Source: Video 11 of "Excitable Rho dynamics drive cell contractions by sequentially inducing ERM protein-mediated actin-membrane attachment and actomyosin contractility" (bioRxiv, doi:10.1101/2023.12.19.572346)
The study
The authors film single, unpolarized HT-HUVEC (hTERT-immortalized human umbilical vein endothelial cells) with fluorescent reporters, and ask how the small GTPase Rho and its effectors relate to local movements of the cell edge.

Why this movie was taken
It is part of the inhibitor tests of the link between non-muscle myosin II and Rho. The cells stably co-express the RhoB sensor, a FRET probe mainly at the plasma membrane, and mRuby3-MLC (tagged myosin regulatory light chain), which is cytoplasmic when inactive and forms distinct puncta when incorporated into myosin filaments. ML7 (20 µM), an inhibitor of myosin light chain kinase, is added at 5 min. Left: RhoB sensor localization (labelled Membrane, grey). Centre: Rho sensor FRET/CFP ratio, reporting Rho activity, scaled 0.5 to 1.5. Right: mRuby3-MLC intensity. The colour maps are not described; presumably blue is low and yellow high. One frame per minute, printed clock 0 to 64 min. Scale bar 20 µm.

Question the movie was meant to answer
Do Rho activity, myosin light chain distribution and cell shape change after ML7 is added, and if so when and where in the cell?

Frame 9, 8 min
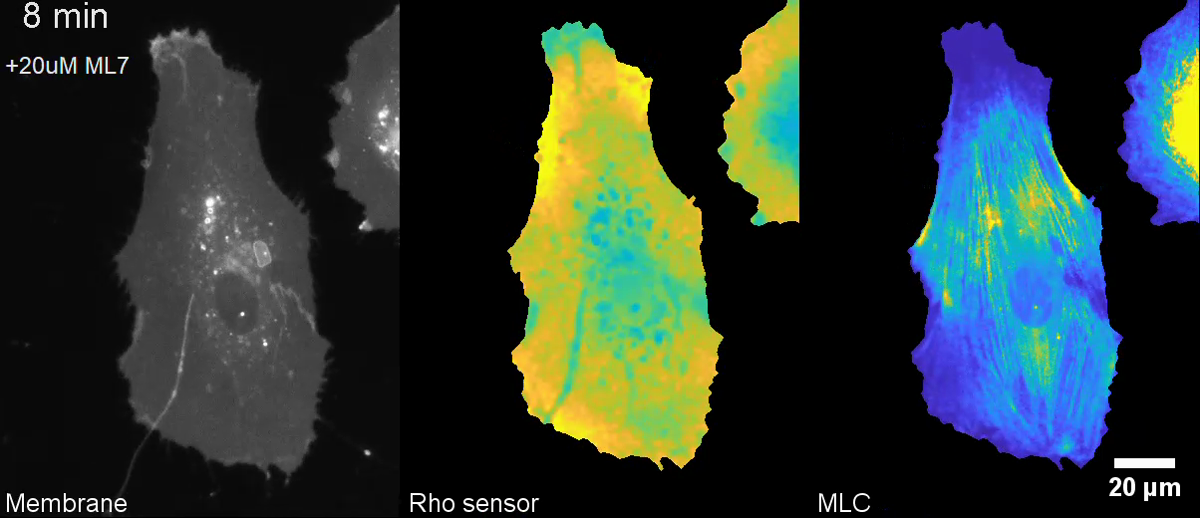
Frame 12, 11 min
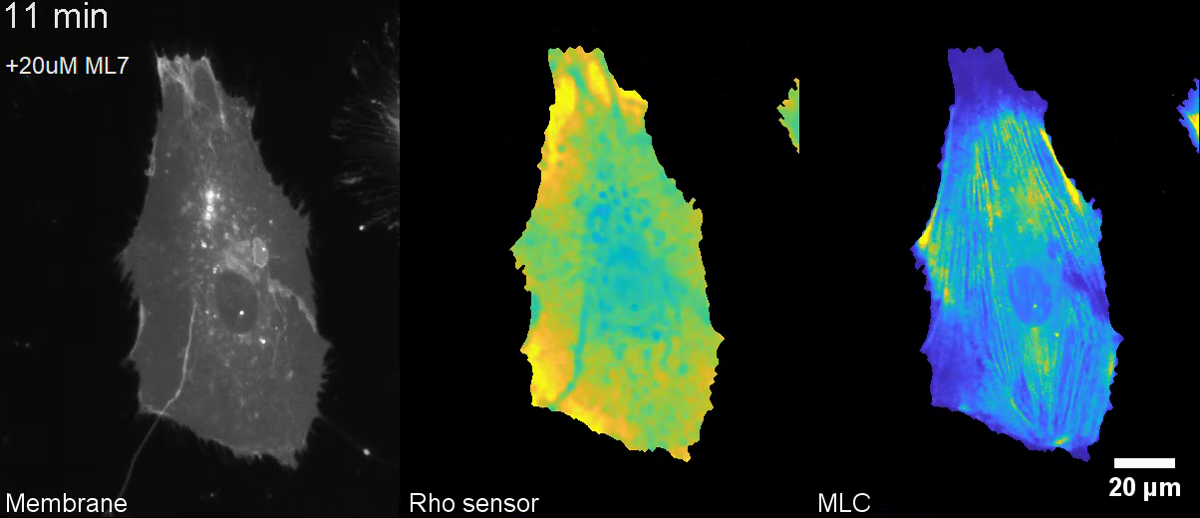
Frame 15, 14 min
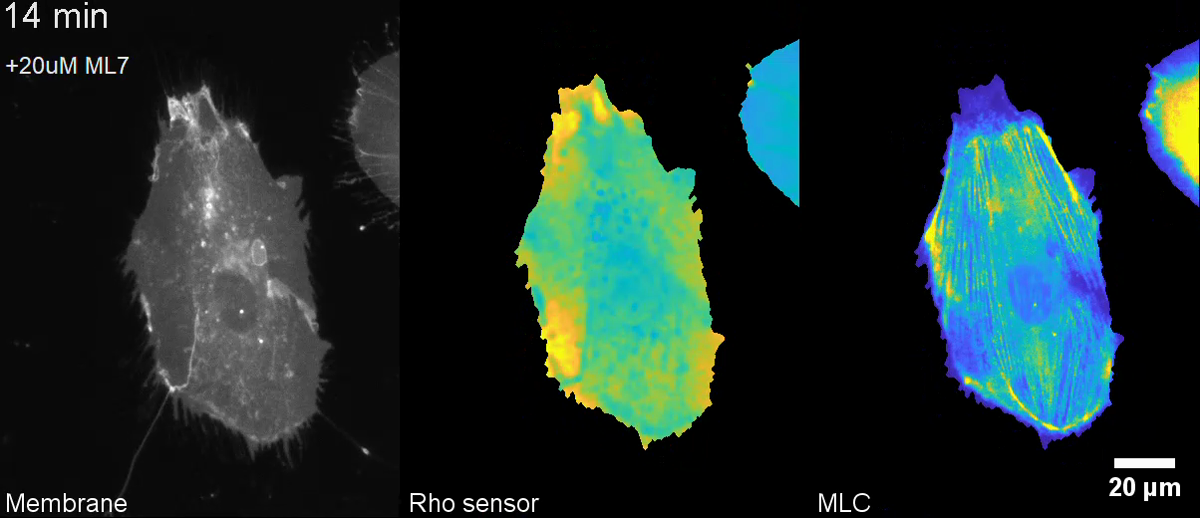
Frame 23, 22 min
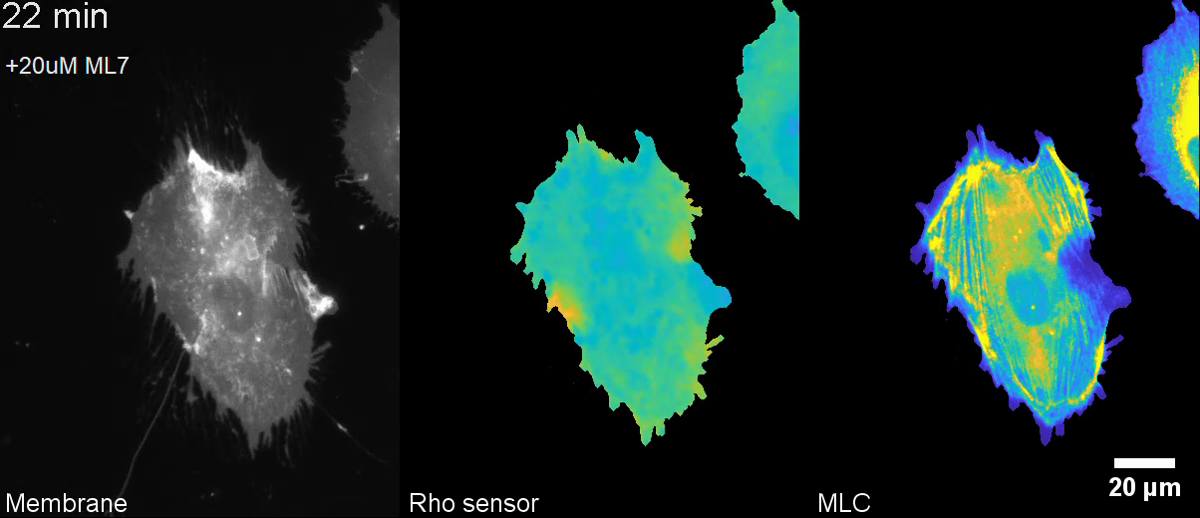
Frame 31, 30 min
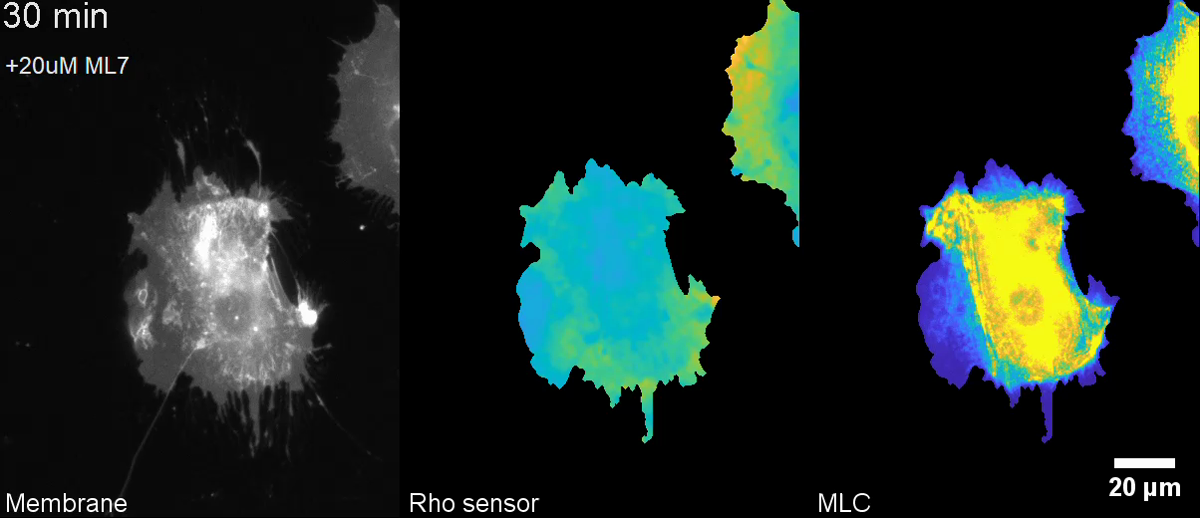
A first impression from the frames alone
Two time scales: whole-cell shrinkage follows the Rho peak by about 20 min, whereas local retractions follow Rho by only a few minutes. Seen: Rho peaks cell-wide at about 6 min and is back near its starting mean by about 28 min. The cell keeps shrinking through that decline and is smallest at about 28 min. Later local events are faster: at one lamella tip Rho rises at 47-49 min and the tip draws back by 51 min. Inference: the early surge may set up a long-lived contractile state, such as stable filaments, slow dephosphorylation or progressive loss of adhesions, that no longer needs high Rho. A short Rho-ROCK-myosin delay alone does not explain it. The pattern could also be spontaneous contraction unrelated to the drug.

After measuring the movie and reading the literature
Cell shrinkage trails its Rho surge by minutes
In one cell given ML7, Rho activity jumps across the whole cell and the cell then shrinks by half over about 20 minutes, but the shrinking is fastest about 6 minutes after the Rho peak, so the claimed 20-minute delay mostly reflects comparing a peak with an end point.

What could not be tested comes first. This is one cell, there is no second ML7 movie, no adhesion or force marker, and nobody added a ROCK inhibitor late. Cause is therefore open.

The events themselves are real. After ML7, mean Rho rises from 1.03 to 1.25 at 6 min and is at 1.01 by 28 min, while area falls 53% to a first minimum at 28 min; the lowest area comes at 50 min.

The 20 min delay is mostly a matter of definition, because it compares a peak with the end point of a movement. The cell shrinks fastest at 12 min, 6 min after Rho, in 16 of 16 analysis settings, and half the loss is over by 14 min. Rho-to-myosin delays of minutes are known in these cells: 5-6 min in Video 10 and 200 s over 27 cells in Suppl. Fig. 4.

Whether such a delay is enough cannot be settled here. One delay driven by measured Rho fits the area curve to 2.7%, but a sigmoid without Rho fits to 2.5% and a plain drug step to 3.0%. Trained on the first 11-15 min, the Rho model beats the step on later frames, yet leaves 11-13% of the drop unexplained. An abnormal step between frames 5 and 6 probably hides time or a disturbance, and a few hidden minutes would change the fitted delay from 5 to 13-35 min.

Some contrast between whole cell and edges survives weakly. At single edge windows Rho and retraction coincide within about a minute. With equal settings the edge keeps moving for a median 16.5 min after local Rho peaks early and 9 min late, from about 6 and 4 events, and this is threshold-dependent. Up to 19-29% of the loss occurs near basal mean Rho, with a burst at 24-26 min while a gap opens along one side.

The paper rules out two simple ideas. Control fields do not shrink while ML7 fields lose about 60%, so it is not spontaneous; Y27632 with ML7 still gives about -45%, so ROCK is not the sole driver (Fig. 4h). Rho level alone also fails: nocodazole gives more and longer Rho but about -42%, and Y27632 raises Rho while the cell spreads. A direct ML7 effect on the periphery is a serious rival.

The paper plots the Rho transient and area at 30 min, not the time course. Endothelial responses outlasting Rho are known, and optogenetic Rho activation shrinks endothelial cells to a minimum at 7 min. An ordinary delayed contraction is the best reading, at about even odds.

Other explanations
1. Contraction that continues without Rho (first reader). For: 19-29% of loss at Rho excess below 10-25%; 11-13% of the drop beyond the held-out prediction; 24-26 min burst. Against: not needed for most of the loss; fibroblast traction relaxes when RhoA is switched off. Probability 0.2.
2. Adhesion failure with recoil, or direct ML7 action on peripheral myosin/adhesions. For: retraction fibres and a side gap at 23-29 min; a step input fits the full curve (3.0%); cross-drug mismatch above. Against: step input predicts held-out frames worse. No adhesion marker. Probability 0.25.
3. Local Rho hidden in the mean. r 0.47 at 14-21 min but 0.17 at 20-28 min. Partial.
4. Spontaneous contraction. Against: control area about 0% in 26 fields, ML7 about -60% in 26 fields (Fig. 4h). Below 0.03.
5. ROCK as sole driver. Against: Y27632+ML7 still about -45%.
6. Artefact: abnormal frame 5-6 step hides the true Rho rise; it changes the lag and tau, not the existence of shrinkage.

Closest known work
Nearest: PMC11378911 (opened, passages), the published version: same ML7 Rho transient, 30 min area loss and local Rho-myosin delay; no area kinetics. 
PMC10393062 (opened, passages): optogenetic p63RhoGEF in endothelial cells, area minimum about -40% at 7 min, recovery with light still on; same Rho-to-area loss, faster and reversible. 
PMC4857094 (opened, passages): thrombin in HUVEC, Rho FRET at base by 10-15 min, RhoC junction loss still seen at 30 min; monolayer, no single-cell area. 
PMC5477492 (opened, passages): traction relaxes promptly when optogenetic RhoA stops. 
PMC7710677 and PMC8942371, opened, passages: Rho-myosin pulses; RhoA before local retraction. 
Left as new: only the area-rate timing in one ML7 cell.

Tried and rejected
One-delay fit as proof of a Rho-driven delay: withdrawn, Rho-free curves fit as well. Early 19 min against late 7 min local lag: withdrawn, unequal windows and thresholds. Mean MLC as myosin activation: mean x area is constant. Spontaneous contraction: rejected (Fig. 4h). Late whole-cell Rho against loss rate: no positive correlation at 0-7 min; local windows find one with the same masks. Neighbour cell: Rho rises 0.91 to 1.22 by 9-10 min, but it is cut by the frame, so area is unusable. Lag to peak retraction speed: too scattered.

